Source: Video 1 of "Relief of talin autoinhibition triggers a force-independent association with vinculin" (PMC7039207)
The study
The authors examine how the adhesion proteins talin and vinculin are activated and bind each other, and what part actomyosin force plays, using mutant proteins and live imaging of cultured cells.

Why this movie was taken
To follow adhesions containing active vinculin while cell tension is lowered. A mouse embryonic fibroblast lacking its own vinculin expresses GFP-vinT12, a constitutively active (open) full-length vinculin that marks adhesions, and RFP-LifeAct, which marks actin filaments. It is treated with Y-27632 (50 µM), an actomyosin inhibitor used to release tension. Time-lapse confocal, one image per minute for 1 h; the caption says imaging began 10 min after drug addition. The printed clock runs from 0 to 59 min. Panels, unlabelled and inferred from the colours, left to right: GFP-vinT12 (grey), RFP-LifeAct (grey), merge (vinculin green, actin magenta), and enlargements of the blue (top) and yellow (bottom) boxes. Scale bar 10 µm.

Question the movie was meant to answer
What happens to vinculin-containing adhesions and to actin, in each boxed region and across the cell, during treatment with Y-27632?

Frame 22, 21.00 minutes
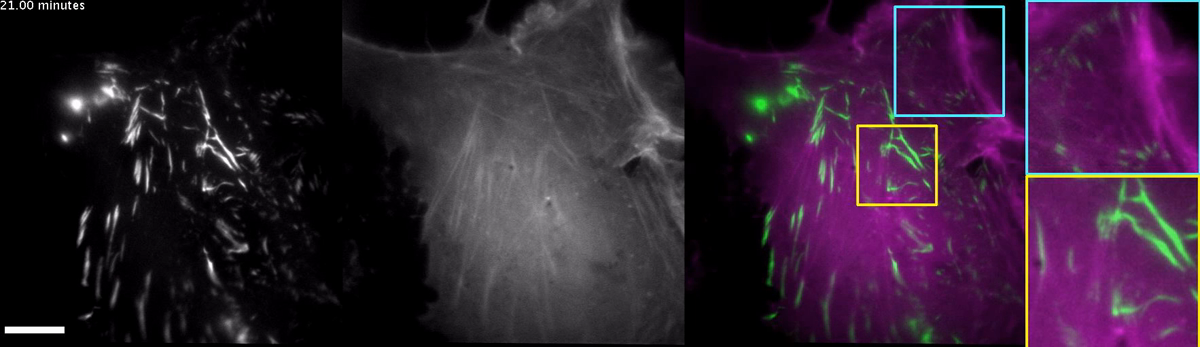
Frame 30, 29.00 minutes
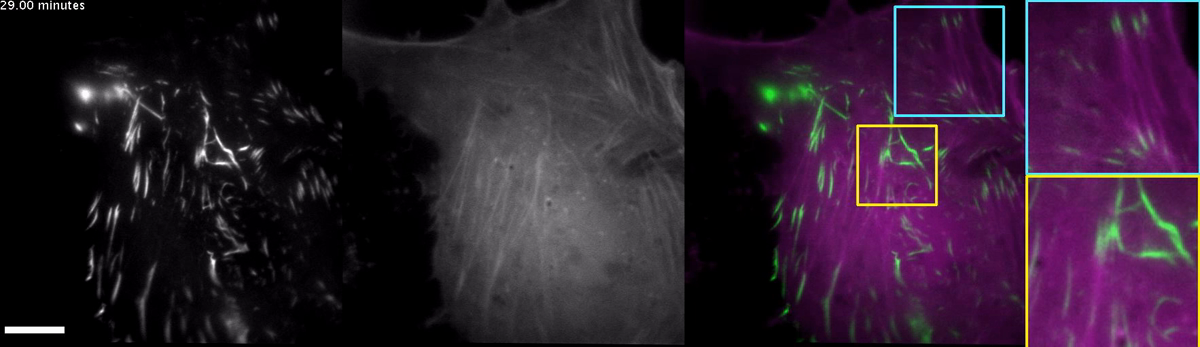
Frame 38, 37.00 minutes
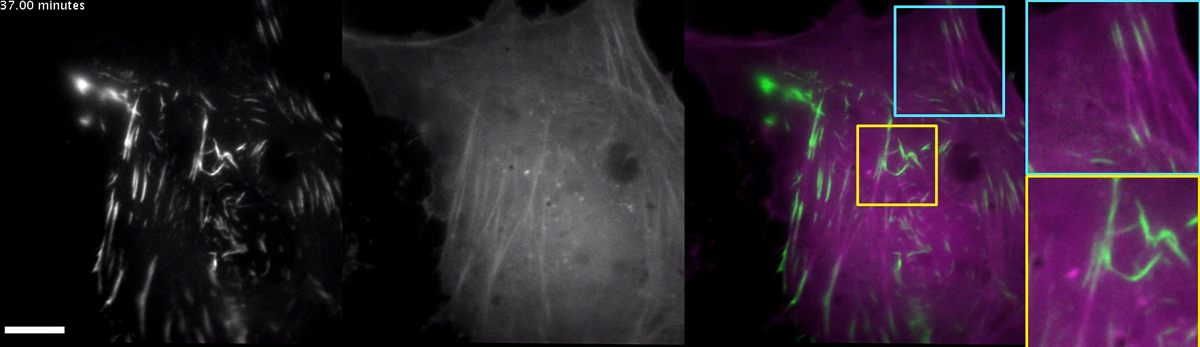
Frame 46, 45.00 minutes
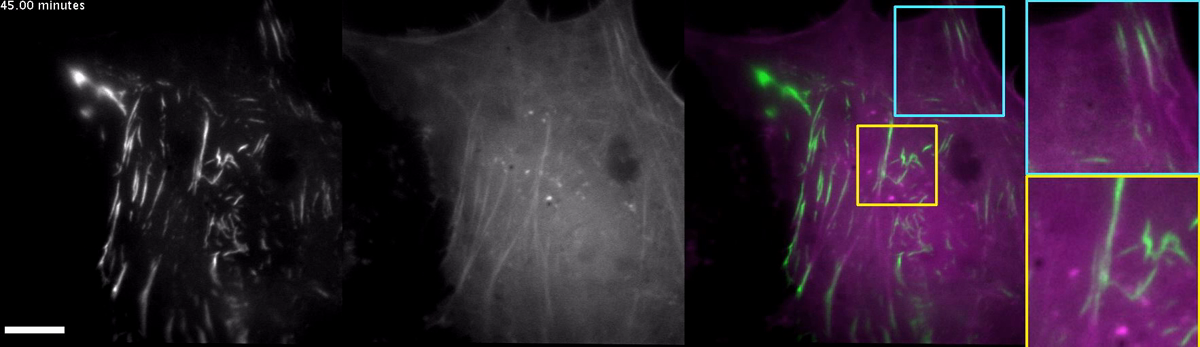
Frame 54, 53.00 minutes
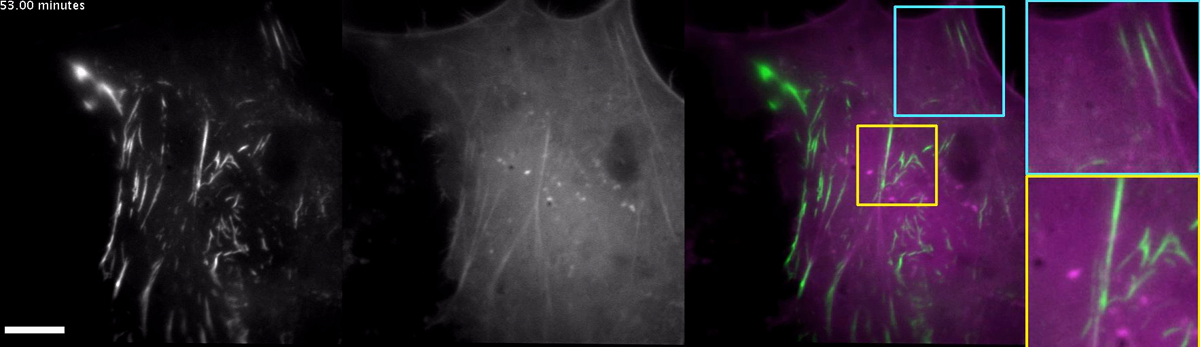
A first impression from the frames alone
A branched, tufted adhesion is recast into a long straight strand along a newly sharpened actin bundle during ROCK inhibition. Seen: an actin bundle sharpens below the tuft at about 21-29 min. The tuft and stalk are then drawn out along it, and the strand stays straight and bright to 59 min while the neighbouring off-bundle zigzag dims. The bundle comes first and the vinculin follows its line. Inference: vinT12 may spread along F-actin through its exposed tail, so part of this strand may be decorated actin bundle and not integrin adhesion. Alternatives are an adhesion elongating on a bundle template, or residual or ROCK-independent myosin pull straightening it.

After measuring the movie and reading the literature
Buckled adhesion straightens and slides along actin bundle
In one drug-relaxed cell, one frayed cell-to-surface attachment slid inwards at about 0.2 micrometres per minute and became a straight line along an actin cable that had appeared at its inner end; what pulled it was not tested.

Untested first: what pulled the adhesion, whether myosin was involved, and whether integrin and talin line the strand. The evidence is one strand in one cell.

Seen: in the yellow box a frayed tuft, its beaded stalk and a buckled side branch become one straight strand by 45-59 min. Alignment with the actin bundle rises from 0.01 at 18 min to 0.92 at 52 min, while the neighbouring zigzag stays at 0.32 or below. The knot slides 7.6 um at about 0.2 um/min and its distance from the upper band grows from about 4.9 to 8 um. Fixed spots do not move. Straightening is not unique: 4 of 8 disordered tiles became ordered, two of them on this column, and a second tuft was drawn out but faded.

Below the tuft, actin appears before vinculin by a median of 3-15 min; in the upper strand the order is reversed. So the bundle leads only where the adhesion moves into it.

The mechanism is mixed. The vinculin bands travel as a pattern, and actin on this line moves at a similar speed from 20 to 40 min while five of six control lines do not. These favour towing. Against simple towing, a mask that follows the strand gains 51% vinculin as its length doubles, while the cell as a whole loses 23%; an earlier fixed corridor had wrongly suggested no gain. Later actin motion is inconsistent. I therefore favour towing plus added or gathered material (about 0.6) over pure assembly on a template (0.2) or vinculin coating the actin (0.15). Coating is weakened by bundle ahead of the tuft with little vinculin and by the absence of general capture on actin, but only an actin-binding mutant would exclude it.

The paper describes buckling and bending without disassembly for this region; Fig. 5D stops at 35 min, before the straight strand. Its "Pre-drug" panel looks like frame 1, although the legend puts imaging 10 min after drug.

The nearest opened paper reports adhesion elongation on bundle templates at reduced tension and a similar rate. Drug-resistant vinT12 adhesions and tail-dependent reorientation are also known, and sliding has been blocked by low Y-27632. What is left is one buckled vinT12 adhesion sliding and re-straightening in 50 uM drug, not found in nine searches. Next: vinT12 against a tail mutant, blebbistatin added, traction and talin along the strand, more cells.

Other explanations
(a) Elongation by new assembly on a bundle template, without towing: about 0.2. For: 51% more vinculin, doubled length and roughly constant density relative to the cell; lower end follows earlier actin. Against: internal bands move 4-7.6 um.

(b) vinT12 spreading along or decorating F-actin by its open tail (the first reader's inference): about 0.15. For: vinculin extends onto the bundle and total rises; late overlap with actin is strong. Against: at y=190-200, 30-38 min, actin is 12-16.5 with vinculin mostly 10 or less, though one point reads 28; only 33-39% of actin-ridge pixels in the cell carry vinculin, without upward trend. Not excluded without the mutant.

(c) Drift, focus or scaling: under 0.03. Blurred frames at 6-8, 17 and 41 min do not drive the trend.

(d) Source of the pull: residual myosin, fading drug effect, cell reshaping or actin flow. All compatible with the best reading; not separable here.

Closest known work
Nearest, PMC3726642 (opened, passages): adhesions elongate along an actin bundle template at about 0.15 um/min, even with tension cut by 75%. Same: bundle template, similar rate. Differs: U2OS, paxillin, new adhesions growing; 10 uM Y-27632 abolished lamellar bundles.

PMC3580286 (opened, passages): vinT12 adhesions resist Y-27632; vinT12 reorients faster under cyclic stretch, while tail-less forms fail. Differs: no spontaneous re-straightening in passages read.

PMC11217342 (opened, part): adhesion sliding follows local myosin-II and traction; 0.4 uM Y-27632 prevented it. Differs: sliding here is at 50 uM, with vinT12.

PMC9462884 (opened, passages): tension-dependent central movement into fibrillar adhesions; vinT12 rescues tensin3 adhesions without tension.

PMC4686655 (opened, passages): vinT12 stabilises talin in adhesions under Y-27632.

PMC3767655 (opened, passages): Y-27632 breaks down adhesions with wild-type parts.

PMC7682986 (abstract only): activated vinculin bundles actin in vitro. PMC3275371 (not opened): stress fibre template.

Left as new: one buckled vinT12 adhesion re-straightening and sliding on a bundle under 50 uM Y-27632.

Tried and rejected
"No net vinculin gain" from the fixed corridor: withdrawn, because a moving mask shows a 51% rise.

First corridor kymograph: actin dominated by fixed spots, replaced by a line-following filtered profile.

Cell-wide actin PIV: weak in many windows. On the strand itself (200,170) it gave zero actin motion with correlation 0.73, against the co-motion reading; fixed spots lie there, so it is not decisive.

Actin motion after 42 min: unstable.

Claim that only the strand aligned: rejected, since right-low alignment rose from -0.41 to 0.28 and centre-left was already 0.81-0.96.

Cell-wide capture of vinculin on actin ridges: little change, 0.235 to 0.276. Automatic trace of the lower tuft jumped.

V2 as a control: wrong construct and drug.

